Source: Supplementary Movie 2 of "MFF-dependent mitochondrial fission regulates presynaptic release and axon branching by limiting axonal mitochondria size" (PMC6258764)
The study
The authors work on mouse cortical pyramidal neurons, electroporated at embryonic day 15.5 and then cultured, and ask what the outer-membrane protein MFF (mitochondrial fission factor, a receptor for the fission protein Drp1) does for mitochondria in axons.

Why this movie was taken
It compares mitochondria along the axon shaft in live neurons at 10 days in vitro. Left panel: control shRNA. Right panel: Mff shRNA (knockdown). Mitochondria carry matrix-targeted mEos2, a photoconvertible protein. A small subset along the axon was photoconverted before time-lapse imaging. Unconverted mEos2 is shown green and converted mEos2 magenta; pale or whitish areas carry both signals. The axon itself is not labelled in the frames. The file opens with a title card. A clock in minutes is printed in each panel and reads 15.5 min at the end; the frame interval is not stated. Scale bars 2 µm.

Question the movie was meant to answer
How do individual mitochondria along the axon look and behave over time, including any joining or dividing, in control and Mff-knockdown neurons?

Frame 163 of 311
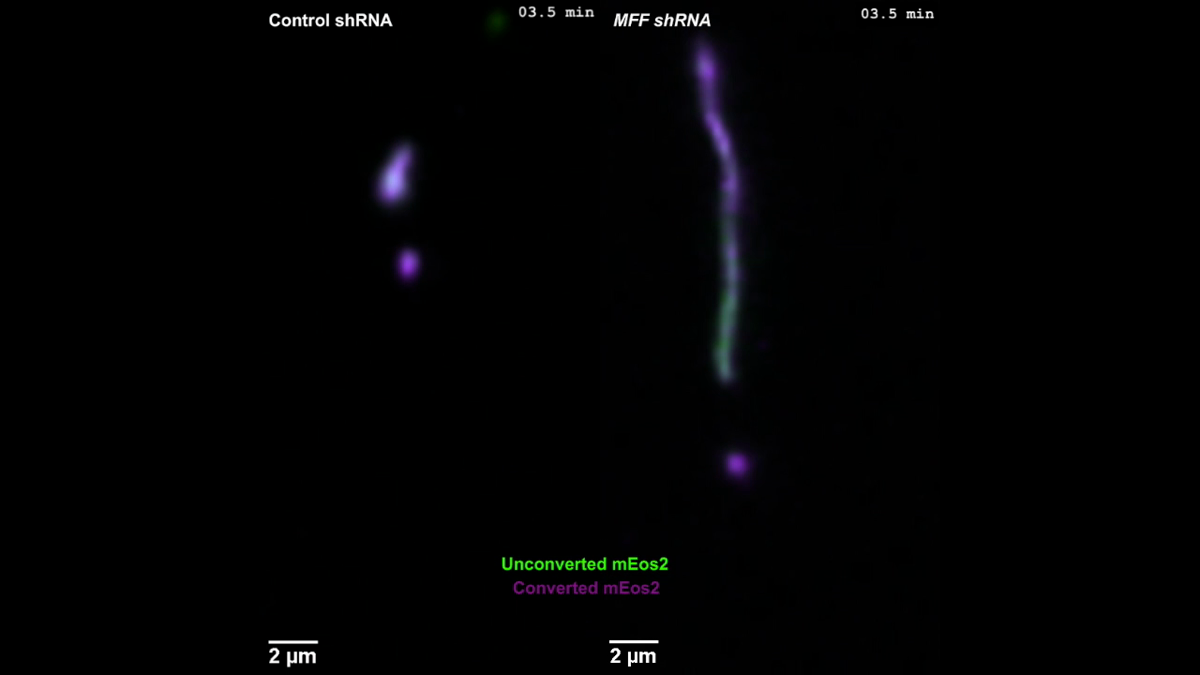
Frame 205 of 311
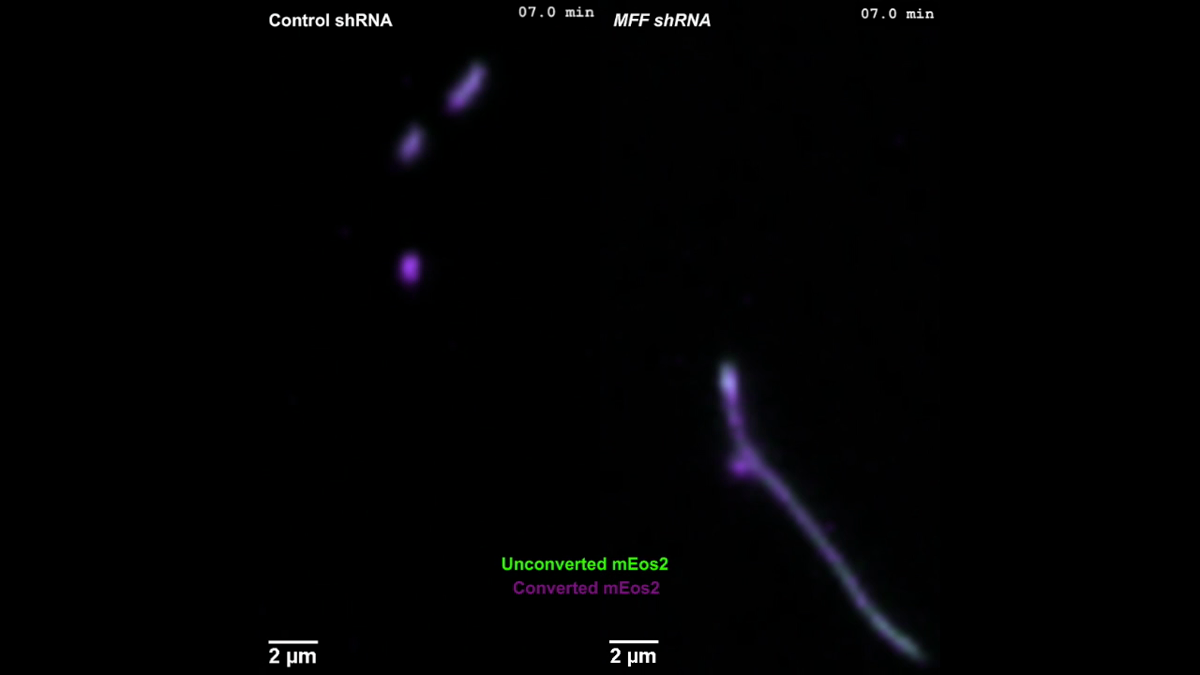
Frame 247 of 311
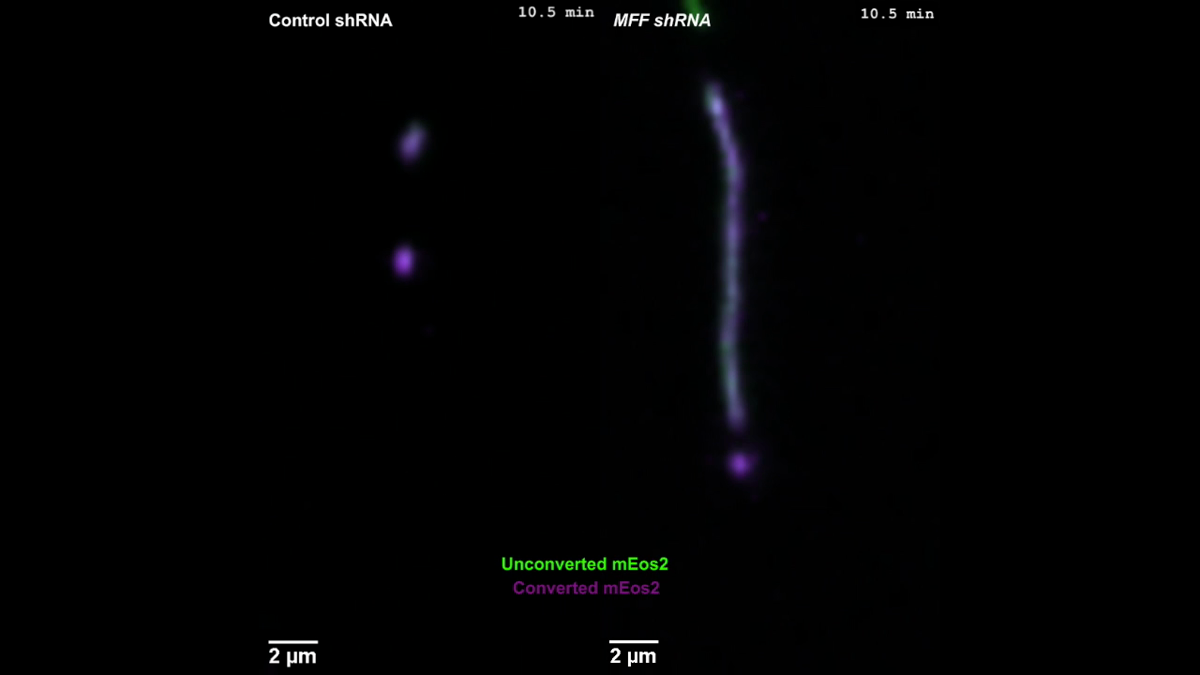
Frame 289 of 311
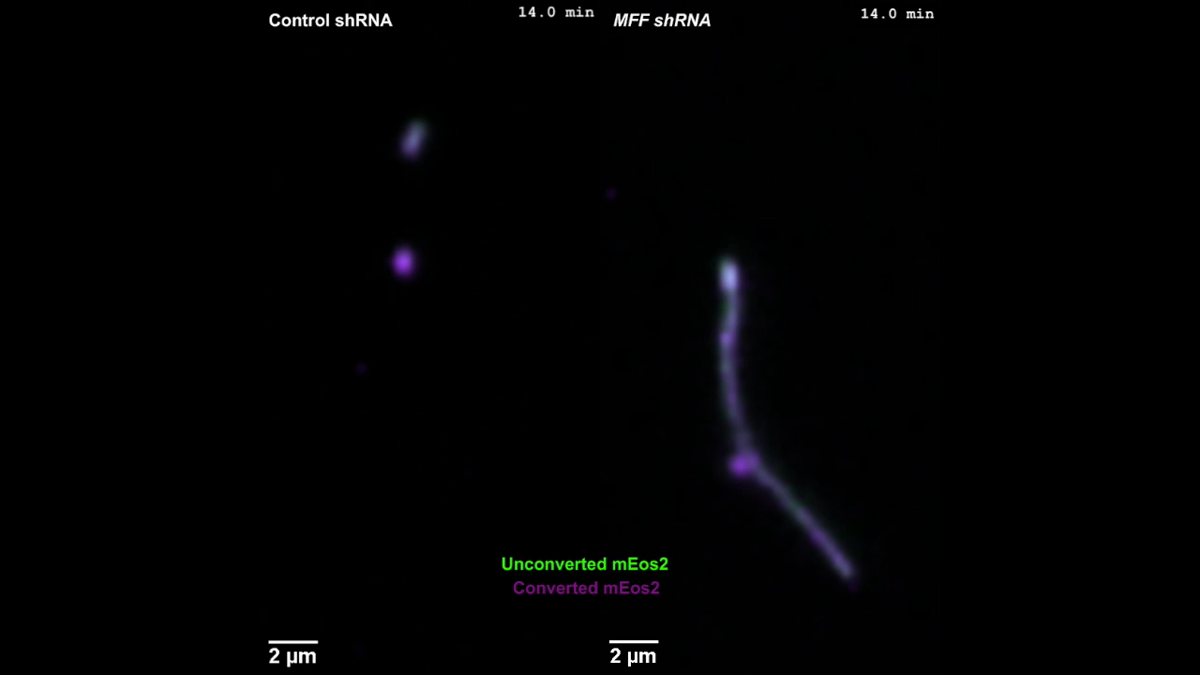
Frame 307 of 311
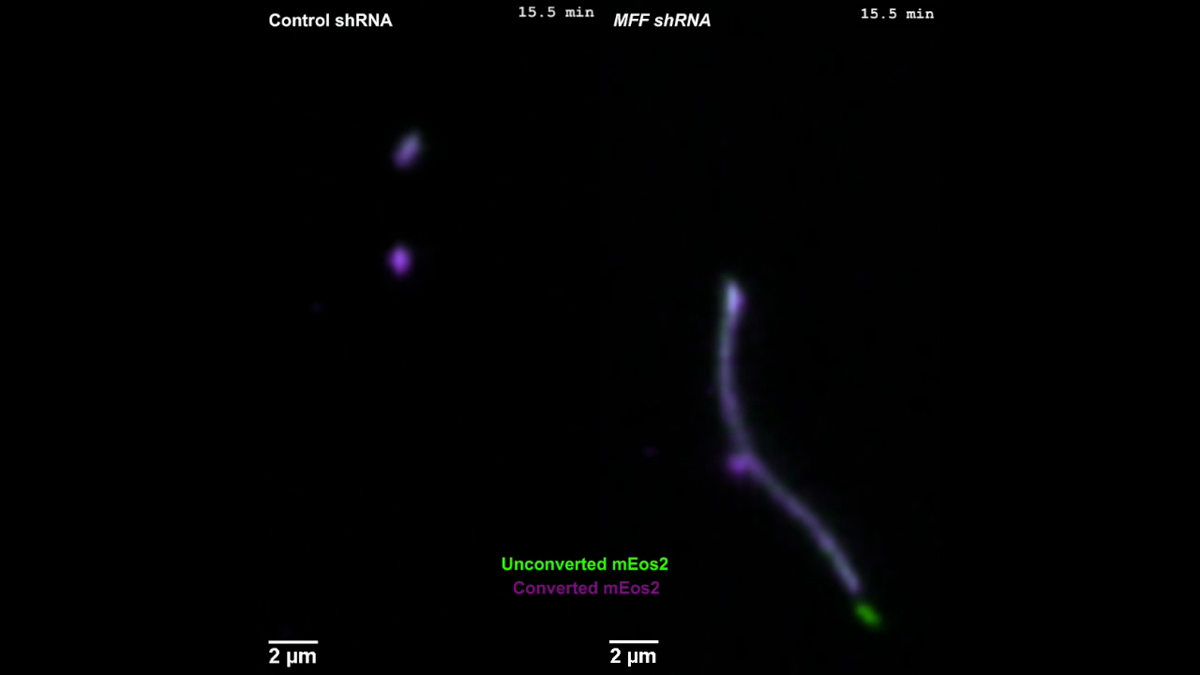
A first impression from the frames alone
One tip turns pale before the stretch beside it and stays distinct to the end. Frames: at 3.5 min this tip is mainly converted. By 4.5 min (frame 176) it is bright and pale, while the stretch just behind it is still strongly converted and the far end is greenish. The label order is then high, low, high in unconverted protein. The pale tip persists through 5, 7, 8, 10, 12.5 and 15.5 min. Known: simple diffusion from the unconverted far end should give a one-way gradient, so the middle should turn pale before the opposite tip. Inference: a second, unnoticed unconverted mitochondrion may have fused or stuck at this tip between 3.5 and 4.5 min. Unconverted organelles do appear beyond this tip at 10.5 and 14.5 min. Alternatively, the tip may be a bulb partly sealed from the tubule. The earlier notes read the pale tip as spread within one matrix, which this order weakens. A thick, bright tip could also look paler through display saturation.

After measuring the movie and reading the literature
Pale mitochondrial tip is mostly just brighter
In this one filmed mitochondrion, the end that looks pale is brighter in both colours, and over time it holds no measurably different mix of green and magenta protein from the tube beside it, so it is not good evidence for a hidden second fusion or a sealed compartment.

What could not be tested comes first. This is one mitochondrion in compressed display frames; no other movie can repeat it (0 of 3 opened), and the cause of the bright tip is unknown. A width test for a thicker tip was negative (13 of 22, p=0.19).

When a green and a magenta mitochondrion fuse, colour should spread from the junction. The first reader saw the tip far from the green end turn pale before the stretch beside it and suggested a hidden second fusion or a sealed bulb.

The look is real: the tip is dim magenta at 3.5-4.0 min and bright and pale from 4.5 min. But paleness mixes amount with composition. Both signals rise in the last 2 µm at 4.5 min (B 2000 to 2648, U 448 to 737), and the tip stays denser than the stretch at 2-4 µm in converted signal at 21 of 22 time points and in unconverted at 22 of 22. A green newcomer could not add converted protein.

Composition does not follow suit. The green image lies about 2 px above and 1 px left of magenta, which paints a pale upper rim. After correction the tip differs from 2-4 µm by +0.004 on average, positive in only 10 of 22 time points, p=0.92. Nothing in the tubule clips at 4.5 min, and total unconverted signal does not step up (241, 241, 238). The method sees a real addition: at 15.0 min an unconverted organelle overlaps the tip, the contrast jumps to +0.40, and it is gone at 15.5 min.

Some measurements go the other way. At 4.5-5.5 min, the reader's time points, the tip is nominally richer than 2-4 µm in 3 of 3, though in 1 of 3 against 4-6 µm. A high-low-high order appears at 4.5 and 5.0 min. Those contrasts (+0.039, +0.048) are within the spread of interior bins (sd 0.056, n=49). The 7.0 min contrast (+0.129) exceeds that spread, just after a large move and with the magenta dot near the comparison bins. The tip bin also averages +0.036 above a diffusion model, before offset correction. A faint speck above the tip at 5.5 min leaves a small addition possible, about 7%.

Fig. 3c appears to show this axon and knob without comment; its 14.5 m green tip is probably the passing organelle. Supplementary Fig. 3 is a different experiment. The nearest opened paper, PMC3981180, reports barriers to matrix spread in fission-deficient mitochondria; none is shown here. Verdict: mostly a brightness and display effect. Nothing new is established.

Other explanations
1. Unnoticed second unconverted organelle fused or stuck at the tip between 3.5 and 4.5 min, about 7%. For: nominal local excess at 4.5-5.5 min (3 of 3 v 2-4 µm); a faint green speck above the tip at 5.5 min. Against: none seen above the tip at 4.0 or 4.5 min; no rise in total U; converted signal rises too, which a green organelle cannot supply. Inferred from a check: excess U at 4.5 min about 6,000 units, against 46,600 for the organelle at 14.5 min and 2,200 for the speck. A small addition is not excluded.
2. Partly sealed tip, about 5%. For: bright tip persists. Against: its ratio climbs with its neighbours to about 0.40 within minutes. A leaky barrier is not excluded.
3. Focus or motion between channel exposures as the main cause, about 6%. For: the change coincides with movement, and 7.0 min is an outlier after a large move. Against: the bright tip recurs in nearly all later time points, including near-still ones.
4. Display clipping, about 2%: no clipping found.

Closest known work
Nearest opened: PMC3981180 (passages). Same: limits on matrix paGFP spread in fission-deficient (DRP1-incapacitated) mitochondria that look fused. Differs: it reports a barrier; here the colours even out in minutes.
PMC3368829 (opened, passages). Same: photoconverted mitoKaede fusion and mixing in neurites. Differs: motor neurons without Mff knockdown, no tip analysis.
PMC6258764 (source, opened): same axon, tip visible in Fig. 3c, not discussed.
PMC7993880 (abstract only): bulb-like mitochondria with contiguous matrix in A549 cells.
Left as new: nothing established; only that this tip's paleness is mostly brightness.

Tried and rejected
Clipping. Green organelle above the tip before 4.5 min (none at 4.0 or 4.5; at 2.5-3.5 min the tip reaches the label row, so the view is limited). Thicker tip by width: not supported (p=0.19); my first draft's claim of thickness is withdrawn. Per-frame tip registration often hit its +5 px limit, replaced by the stationary dot. Far tip as end control: too noisy (sd about 0.11, n=17). Larger assumed offsets shrink the 4.5-5.0 min contrast but do not remove 7.0 min. Diffusion fit does not exclude weak barriers.

